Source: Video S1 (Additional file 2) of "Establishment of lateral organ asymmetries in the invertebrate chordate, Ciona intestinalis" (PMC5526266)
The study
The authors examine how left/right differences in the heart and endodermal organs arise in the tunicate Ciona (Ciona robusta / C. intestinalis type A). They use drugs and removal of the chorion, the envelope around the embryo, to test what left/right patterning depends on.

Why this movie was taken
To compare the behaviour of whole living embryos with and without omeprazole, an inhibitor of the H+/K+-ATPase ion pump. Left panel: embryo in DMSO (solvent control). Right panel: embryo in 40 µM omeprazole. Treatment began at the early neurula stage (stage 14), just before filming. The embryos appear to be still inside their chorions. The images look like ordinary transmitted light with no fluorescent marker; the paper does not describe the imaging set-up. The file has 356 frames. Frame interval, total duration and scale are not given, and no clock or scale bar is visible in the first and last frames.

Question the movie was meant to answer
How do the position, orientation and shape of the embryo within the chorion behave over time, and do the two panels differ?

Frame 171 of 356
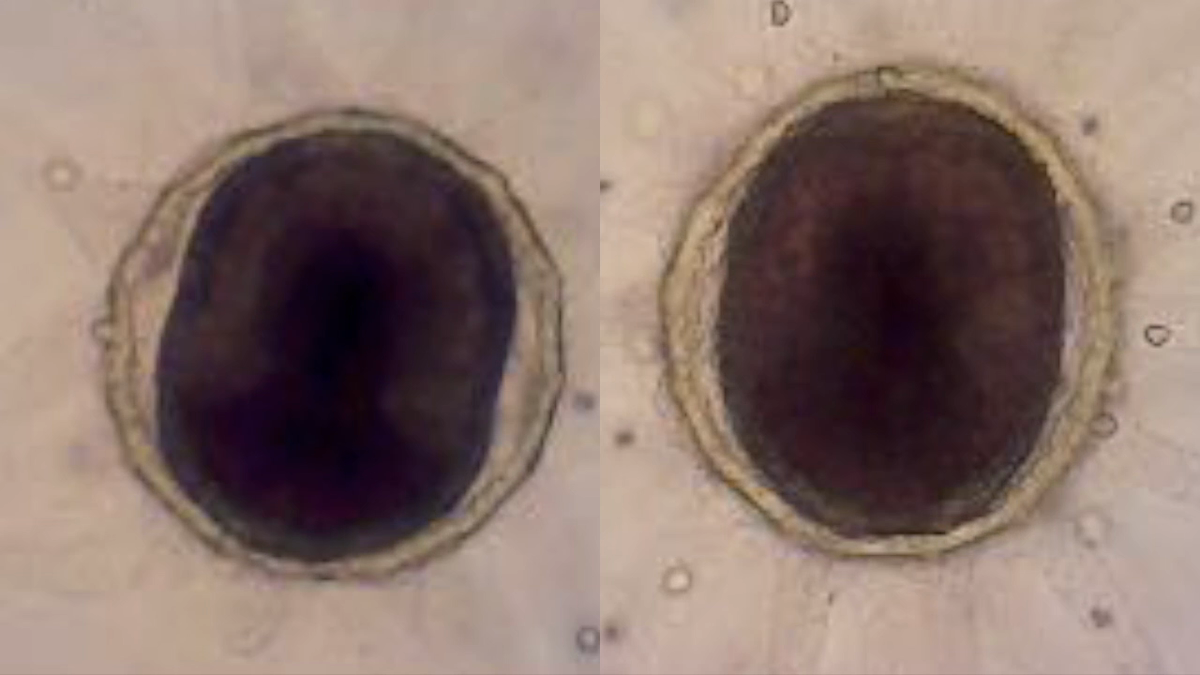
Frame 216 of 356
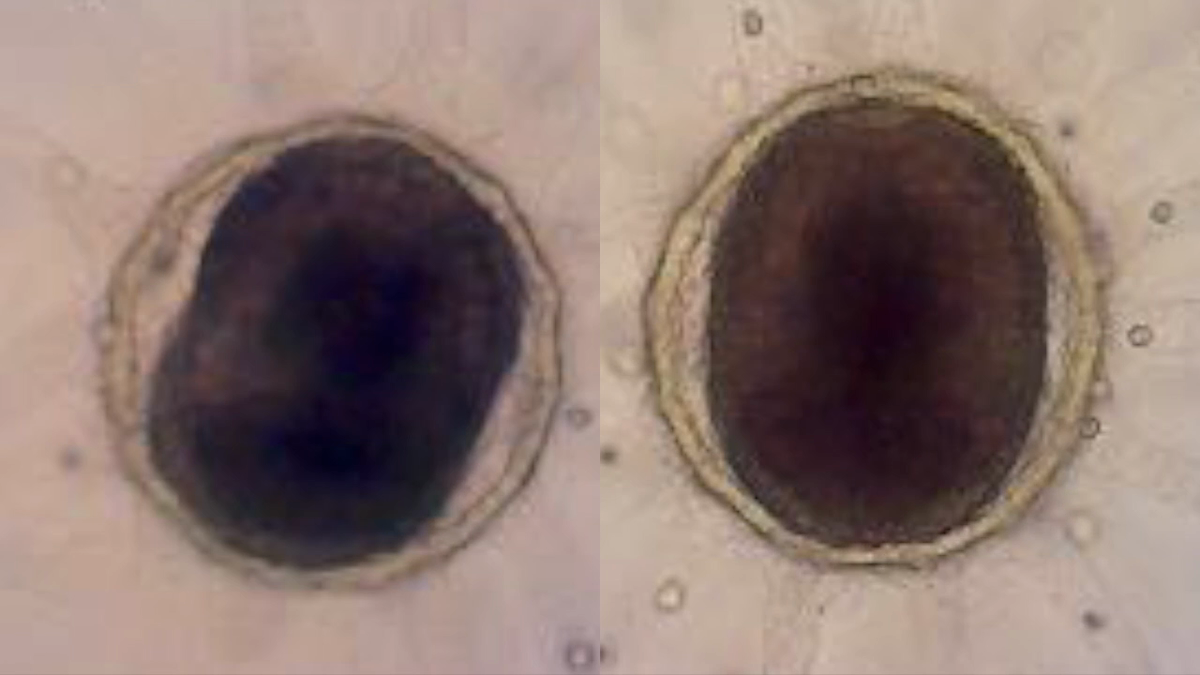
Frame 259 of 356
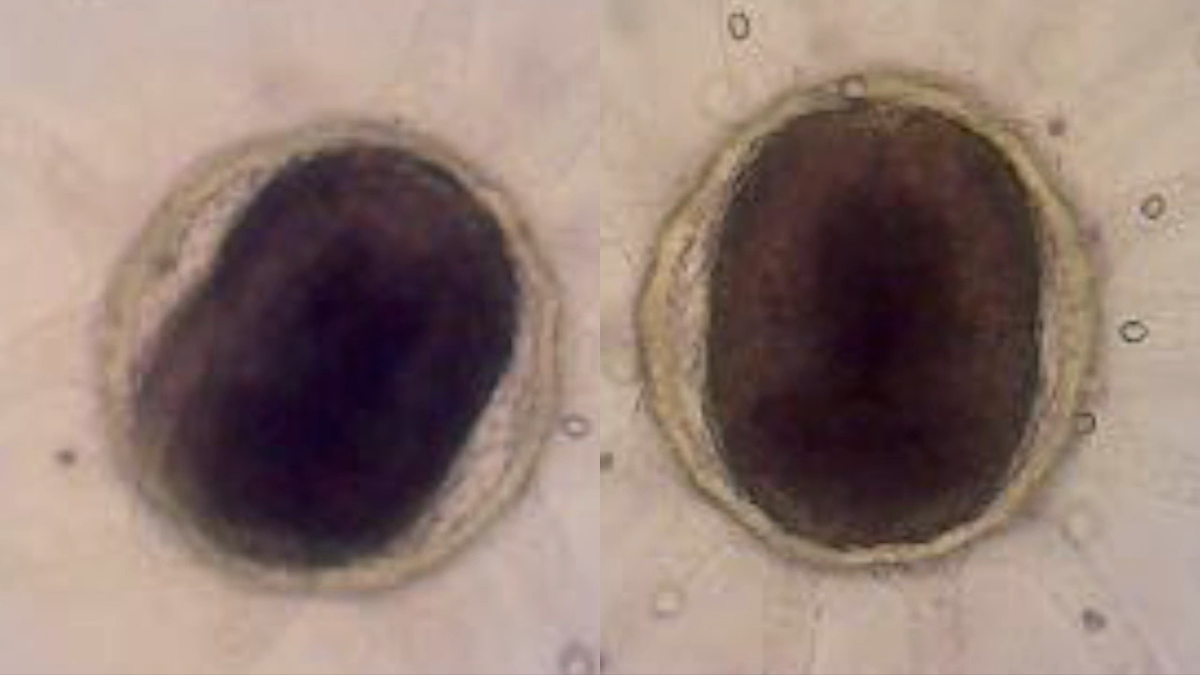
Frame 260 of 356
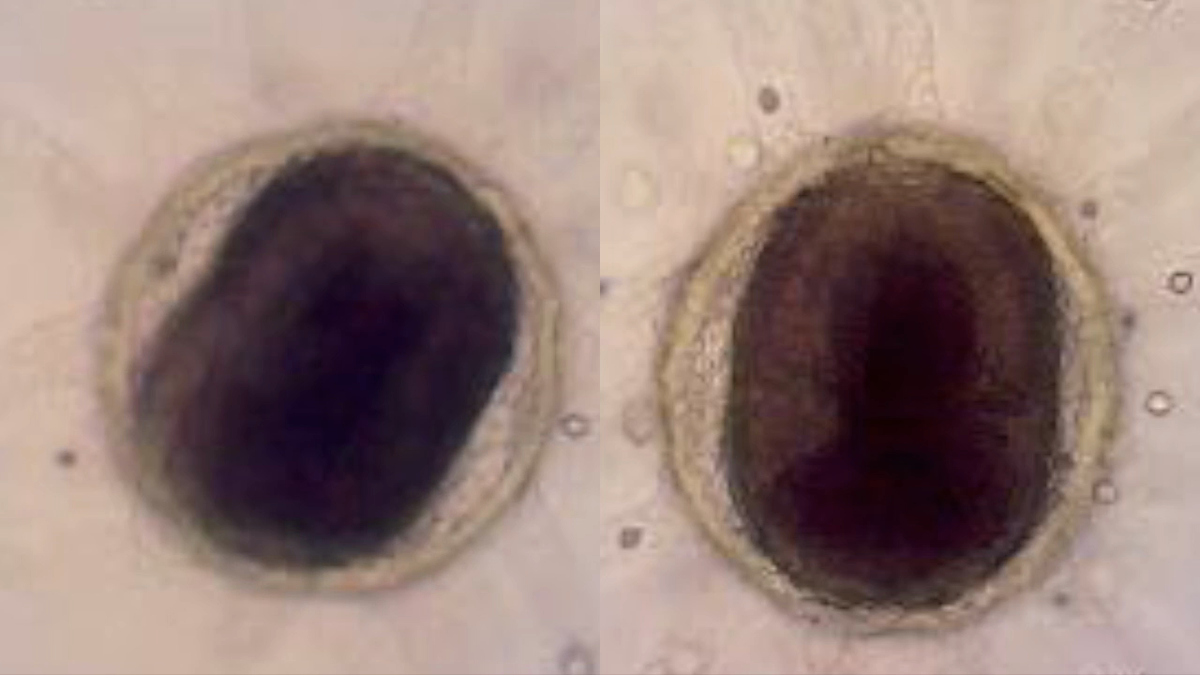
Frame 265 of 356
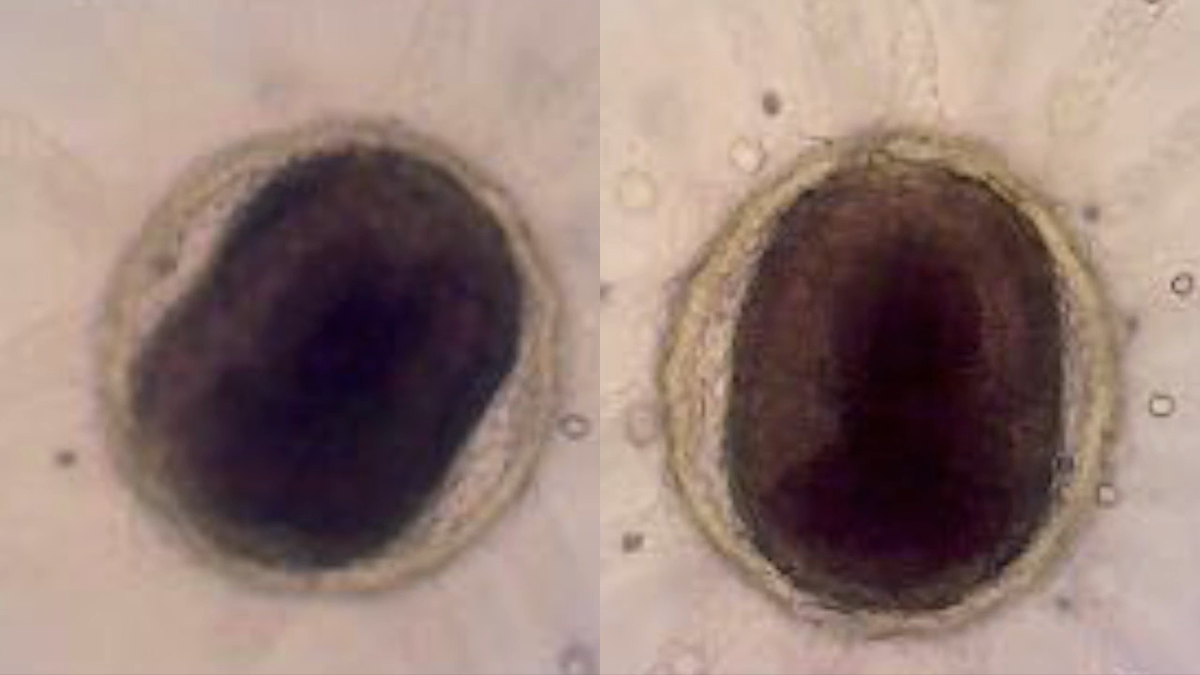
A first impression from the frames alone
Both embryos roll about the long axis with the same handedness, which would match Halocynthia neurula rotation if the dense broad end is the trunk. Seen: in the control, the density moves from the midline to one flank (183-244), returns to the centre with a different form (about 285-305) and ends near the opposite flank (335-356). In the omeprazole embryo the density shifts toward the same flank at first (285-356). The earlier notes report near-face texture sliding the same way in both. Inference: with the dense broad end as trunk, this direction is counterclockwise when viewed from the tail end. Established knowledge, from memory: Halocynthia neurulae rotate counterclockwise in posterior view, driven by epidermal cilia. A chiral roll in Ciona would offer a physical route to left/right information. The notes record the shared sense but not its handedness relative to the body axis.

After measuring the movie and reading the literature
Drug-treated Ciona embryo still rolls, slower and later
In this movie the one control sea squirt embryo rolls about two thirds of a turn around its long axis, and the one omeprazole-treated embryo, which the authors describe as not rotating, appears to roll the same way but later, more slowly per frame and through roughly 40-80 degrees.

Two limits come first. There is one embryo per condition and no clock, axis marker or camera geometry, so neither mechanism nor body-axis handedness can be tested here. And the one further test of rigid rolling in the omeprazole embryo was inconclusive.

Sea squirt embryos turn around their head-to-tail axis inside the chorion at the neurula stage, which is thought to decide which flank touches the envelope. The source paper films this in Ciona and says that omeprazole abolishes it. The first reader saw both embryos rolling the same way.

The pixels agree, in 2 of 2 embryos. In the control, registered to its own axis, surface texture crosses left to right from about frame 170 to the end without reversing, in 35 of 36 local patches. The dark internal mass moves to the right flank (frame 246), back to the centre (294) and to the left flank (342). That is a continuous roll of about 240-270 degrees (188 at the strictest threshold), plus a tilt of nearly 60 degrees in the image plane.

The omeprazole embryo starts later: weakly above chance from frames 162-258 and clearly from 267. It moves in the same direction at 0.5-0.8 degrees per frame against 1.1-1.7 in the control over the same frames, totalling 40-81 degrees. Motion is present in tail, middle and trunk, 23 of 24 patches, and precedes the notch. So the caption's tail morphogenesis is unlikely to be the whole story. But after frame 306 patch speeds are uneven, so shape change is mixed in. Passive settling and a different frame rate are not excluded. Frames 1-40 even show a weak opposite bias.

Handedness is less secure. If the dark bulb beside the concavity is the trunk and the image is not mirrored, the roll is counterclockwise from the tail, clockwise from the head. The paper says "clockwise" without a viewpoint; its Fig. 1d arrow, if on the dorsal face, means clockwise from the tail. The match to Halocynthia rests on memory; only titles were verified.

Control rotation is therefore in the paper, and Ciona rotation was known earlier. What is left as new is narrow: one 40 uM embryo that seems to keep a weak, same-direction roll, and a control that shows under one turn against the "typical" two and a half. Residual cilia are a plausible, untested driver: 45% of cilia stay posterior at 115 uM. Filming many axis-marked embryos at both doses, with cilia stopped, would decide it.

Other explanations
1. The authors' caption: late omeprazole movement is tail morphogenesis. For: overlaps the notch and tail narrowing (frames 320-356), and patch speeds become uneven then. Against: motion is clear in 267-306, before the notch deepens, and is similar in trunk and tail (0.5-0.8 px/frame). About 20% as the sole cause.
2. Passive roll: the embryo settles onto its side as it elongates. For: late, under 90 deg. Against: steady speed from before the notch. About 35% as the driver in omeprazole; with n=1, matching the control's direction has a one-in-two chance.
3. Delay or a different frame rate. For: no clock, and the panels have independent focus jumps. Against: both reach a tailbud-like shape by frame 356, elongation 1.34 and 1.45. Not excluded, about 20%; "slower" holds only per frame.
4. Drift, focus or illumination artefact. Against: outline-registered, shuffle and synthetic tests passed. For: early windows show small directional biases. About 3% for the late motion.
5. Opposite body handedness, from a mirrored image or far-face tracking: 25-30%. It would not change the agreement between the two embryos if both panels were filmed the same way.

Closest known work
NEAREST OPENED: PMC5526266 (source). Same movie; reports control neurula rotation. What is left as new: one omeprazole embryo with a weak same-direction roll, where the paper says none.
Not opened: Nishide et al. 2012 (Halocynthia neurula rotation), Yamada et al. 2019 (epidermal monocilia drive it) and Katsumoto et al. 2013 (hypo-osmotic shock prevents neurula rotation in Ciona): seen only as references in PMC8688927 (opened). Their titles show that ascidian and Ciona neurula rotation were known before. The counterclockwise-in-posterior-view statement for Halocynthia is from memory and unverified.
PMC8276506 (opened): Ciona left-right disruption by dechorionation; passages found give no rotation measurement.
PMC7043131, PMC8718802 (opened): no passage found on ascidian neurula rotation.

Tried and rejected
Cross-correlation of cylinder-mapped texture was biased to zero by static shading; replaced by shear stacking with synthetic and shuffle controls. Rocking in the control was rejected: texture never reverses while the density returns to centre. The patch-speed test for rigid roll was inconclusive. Outline notches identify a ventral side only in the last frames (frame 342: control left 11, right 6 px; omeprazole left 3, right 8 px), and the control has a notch on both sides, so earlier dorsal/ventral facing is inferred. Searches for open text on the Halocynthia direction and the hypo-osmotic paper did not return those papers.

